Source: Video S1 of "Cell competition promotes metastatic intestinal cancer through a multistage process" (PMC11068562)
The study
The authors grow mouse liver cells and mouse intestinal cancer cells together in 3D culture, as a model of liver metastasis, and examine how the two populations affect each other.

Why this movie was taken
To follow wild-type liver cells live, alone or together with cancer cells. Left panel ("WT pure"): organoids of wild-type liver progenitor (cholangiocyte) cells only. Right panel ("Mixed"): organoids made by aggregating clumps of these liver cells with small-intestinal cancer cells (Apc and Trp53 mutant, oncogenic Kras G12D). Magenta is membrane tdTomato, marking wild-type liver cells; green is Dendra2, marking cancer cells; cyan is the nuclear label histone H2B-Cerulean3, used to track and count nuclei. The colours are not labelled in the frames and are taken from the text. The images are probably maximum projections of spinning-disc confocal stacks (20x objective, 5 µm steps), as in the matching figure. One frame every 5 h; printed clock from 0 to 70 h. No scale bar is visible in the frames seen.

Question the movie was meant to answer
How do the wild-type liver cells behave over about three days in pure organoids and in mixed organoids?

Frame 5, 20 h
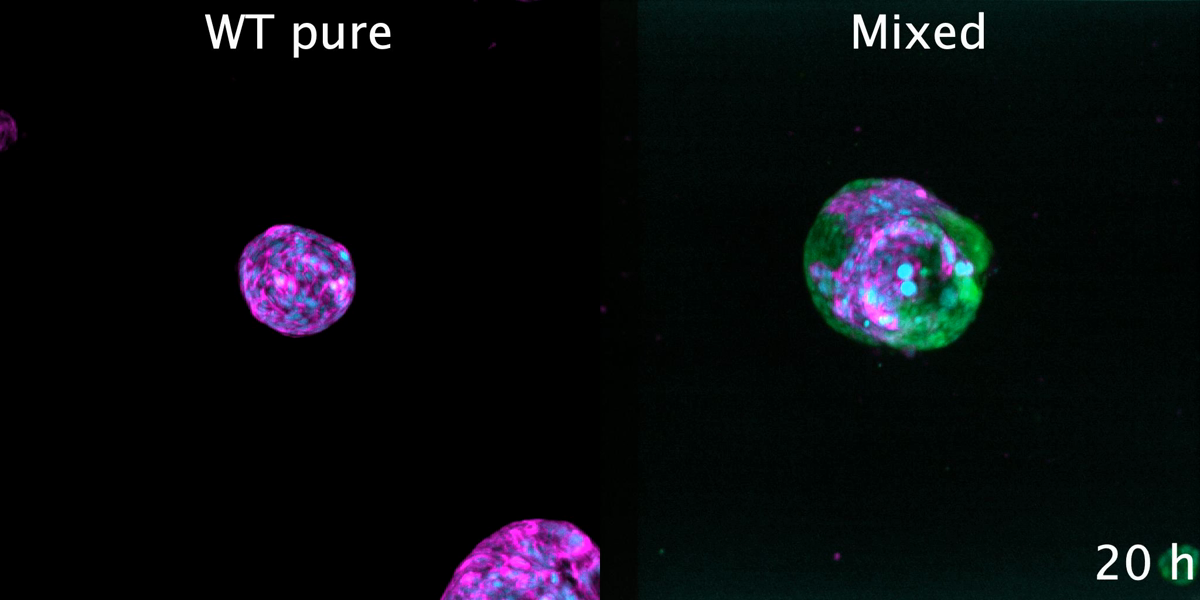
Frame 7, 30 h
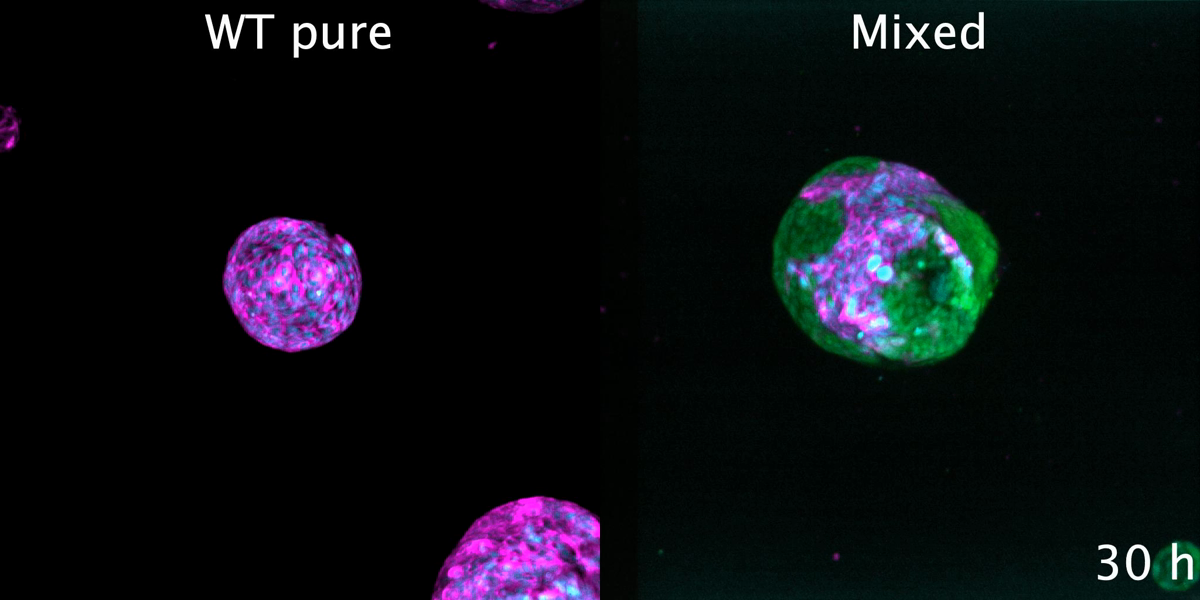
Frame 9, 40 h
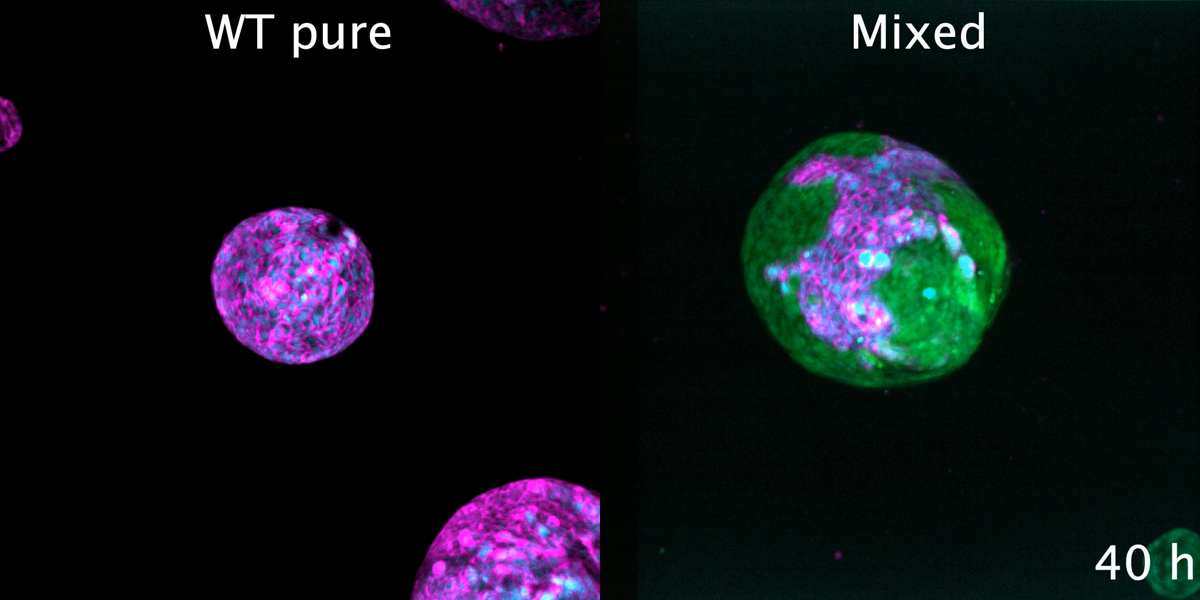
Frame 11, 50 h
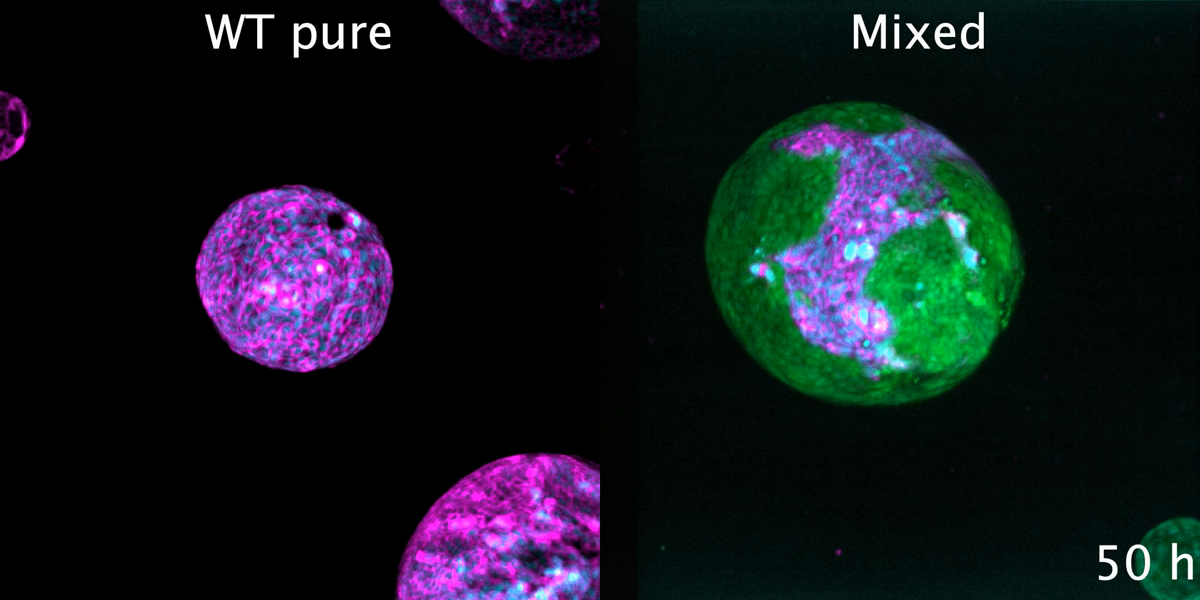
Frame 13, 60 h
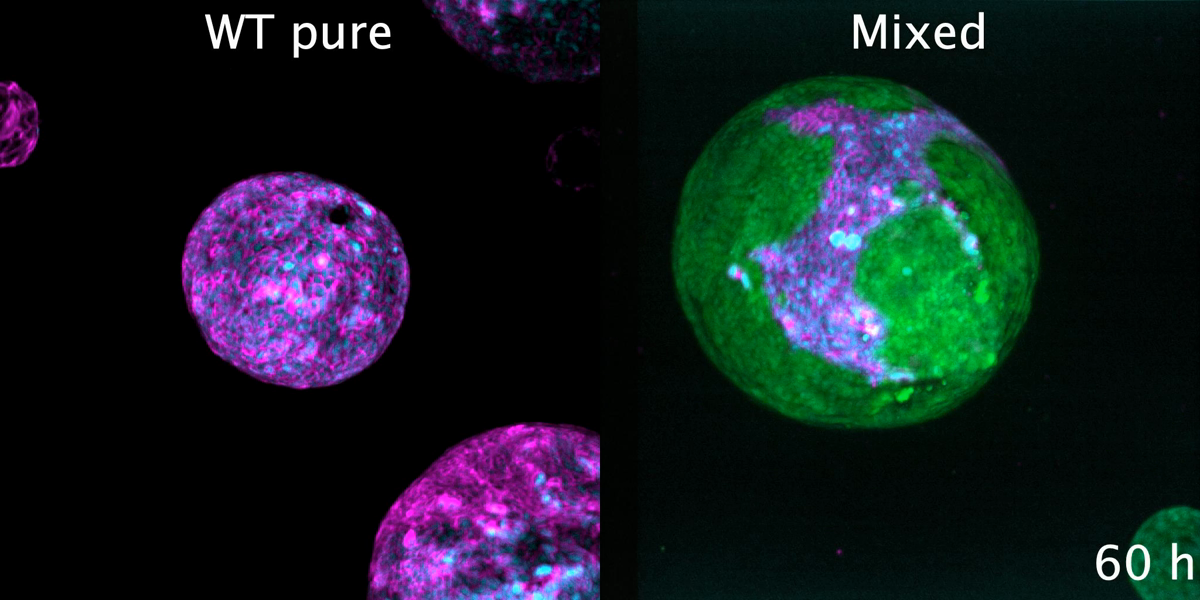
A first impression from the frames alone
Wild-type expansion fades over about two days and then plateaus, while the mixed organoid keeps growing. Frames: the tdTomato territory enlarges clearly to about 40 h, slowly to 60 h, and is flat or slightly smaller at 70 h, while Dendra2 lobes take nearly all the new wall. The pure epithelium keeps expanding. A delayed onset is more informative than an immediate block. Inference: wild-type cells may need accumulated contact, confinement or signal before division stops or loss balances it. The last slowdown is partly shared, because both organoids also widen less after 60 h. One organoid pair in projection cannot separate arrest, death and compaction.

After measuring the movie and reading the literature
Healthy liver cells slow down beside cancer cells
When mouse liver progenitor cells share an organoid with intestinal cancer cells, their patch keeps growing but slows over about three days while the organoid as a whole keeps enlarging; the source paper already counts this slowing, dates its onset and explains it.

What cannot be tested comes first: this projection gives no wild-type nuclear number, and my 2D count failed. The Video S1 evidence is area in one mixed and one pure organoid.

In that mixed organoid the wild-type patch slows. It grows from about 10,300 to 37,500 pixels while the whole organoid grows nearly tenfold, so its share falls from 0.79 to 0.29. Per day, its log growth is 0.63, 0.50, 0.34 and 0.17 over 0-20, 20-40, 40-60 and 60-70 h, against 0.76, 0.81, 0.76 and 0.56 in the pure organoid. Sphere correction keeps the slowing, though growth then rises between 40-50 and 50-60 h.

The plateau is not secure. Between 60 and 70 h the patch changes by anything from +9% to -42% depending on the cut. Adaptive and blue-based cuts give +5 to +9%; the clear losses come from strict or fixed red cuts, and red dims by about 20% in both panels.

Three other movies each show one mixed progenitor organoid. In Video S6 the patch doubles by 40 h and is nearly flat to 55 h, but then rises again. Video S2 is confounded by overlying cancer tissue. In the cell-cycle movie, wild-type S-G2-M area stays near 0.4 until 32 h, falls to 0.10 at 48 h and vanishes by 72 h, at three intensity cuts, while the pure organoid keeps cycling; nuclear cover rises meanwhile.

The best explanation is delayed loss of cycling with compaction. Arrest in the Video S1 organoid is inferred, because it carries no cell-cycle reporter. The first reader's trigger, accumulated contact, confinement or signal, is untested, and death cannot be separated here; the authors found no increase in apoptosis or extrusion.

The paper already has this. Figure 1F counts nuclei in 65 pure and 47 mixed organoids: curves overlap to about 20 h, then separate, with the mixed mean still rising to about 4.0-fold. The text says effects on progenitors first appear after 30 h. Figures 3, 4 and S3 show compaction, arrest and loss of SOX9. One set is weaker: the fall in progenitor percentage in Figure S5I is not significant. Related work differs in that losers die. Nothing in the observation remains new.

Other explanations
1. Projection or curvature makes the slowdown. For: walls are superimposed early. Against: slowing survives sphere correction and 3D counts show it. About 5% as main cause.
2. tdTomato dimming makes the terminal plateau. For: about 20% red loss in both panels at 60-70 h, and only strict or fixed red cuts shrink clearly. About 75% likely to explain 'flat or smaller'.
3. Death or extrusion balances division. For: bright compact bodies persist in the wild-type field, identity unknown. Against: authors found no increase in apoptosis or extrusion, and S-G2-M itself disappears in the FUCCI organoid. About 5-10% as main cause; not testable in this projection.
4. Compaction alone, numbers rising at the pure rate. For: lower inter-nuclear distance, rising nuclear cover. Against: 3D mean about 4.0x against 7.3x at 70 h. Contributes, not sufficient.
5. General late slowdown. True for part of 60-70 h (pure 0.76 to 0.56/day) but wild-type drops to 0.17.

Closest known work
PMC11068562 (source, opened): nearest. Same organoids and the same delayed slowing, counted in 3D and attributed to compaction and cell-cycle arrest. Nothing in the observation is left as new; the firm plateau is not in its mean curve.
PMC8278394 (passages opened): same group, wild-type small intestine with the same type of cancer cells; wild-type surface declines through apoptosis rather than arrest.
PMC8443275 (passages opened): human pluripotent variants corral and crowd wild-type cells; crowding is shared, but losers were not arresting and died.
PMC8666359 and PMC8137148 (abstract openings only): mixed-organoid protocol; model of epithelial competition.

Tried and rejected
H2B blob counting in projection: density about constant (12 and 10 per 1,000 px) at all times, as a blur-limited detector would give, and blind to the compaction of Fig. 3C; discarded. Fixed red thresholds: biased by dimming. Video S2 r>g area: confounded by overlying cancer wall. Border-distance FUCCI profile: small, inconsistent over time and open to colour overlap, so not claimed. Early FUCCI values are noisy in the pure organoid (0.13 at 8 h), so only the trend from 40 h is used as control.

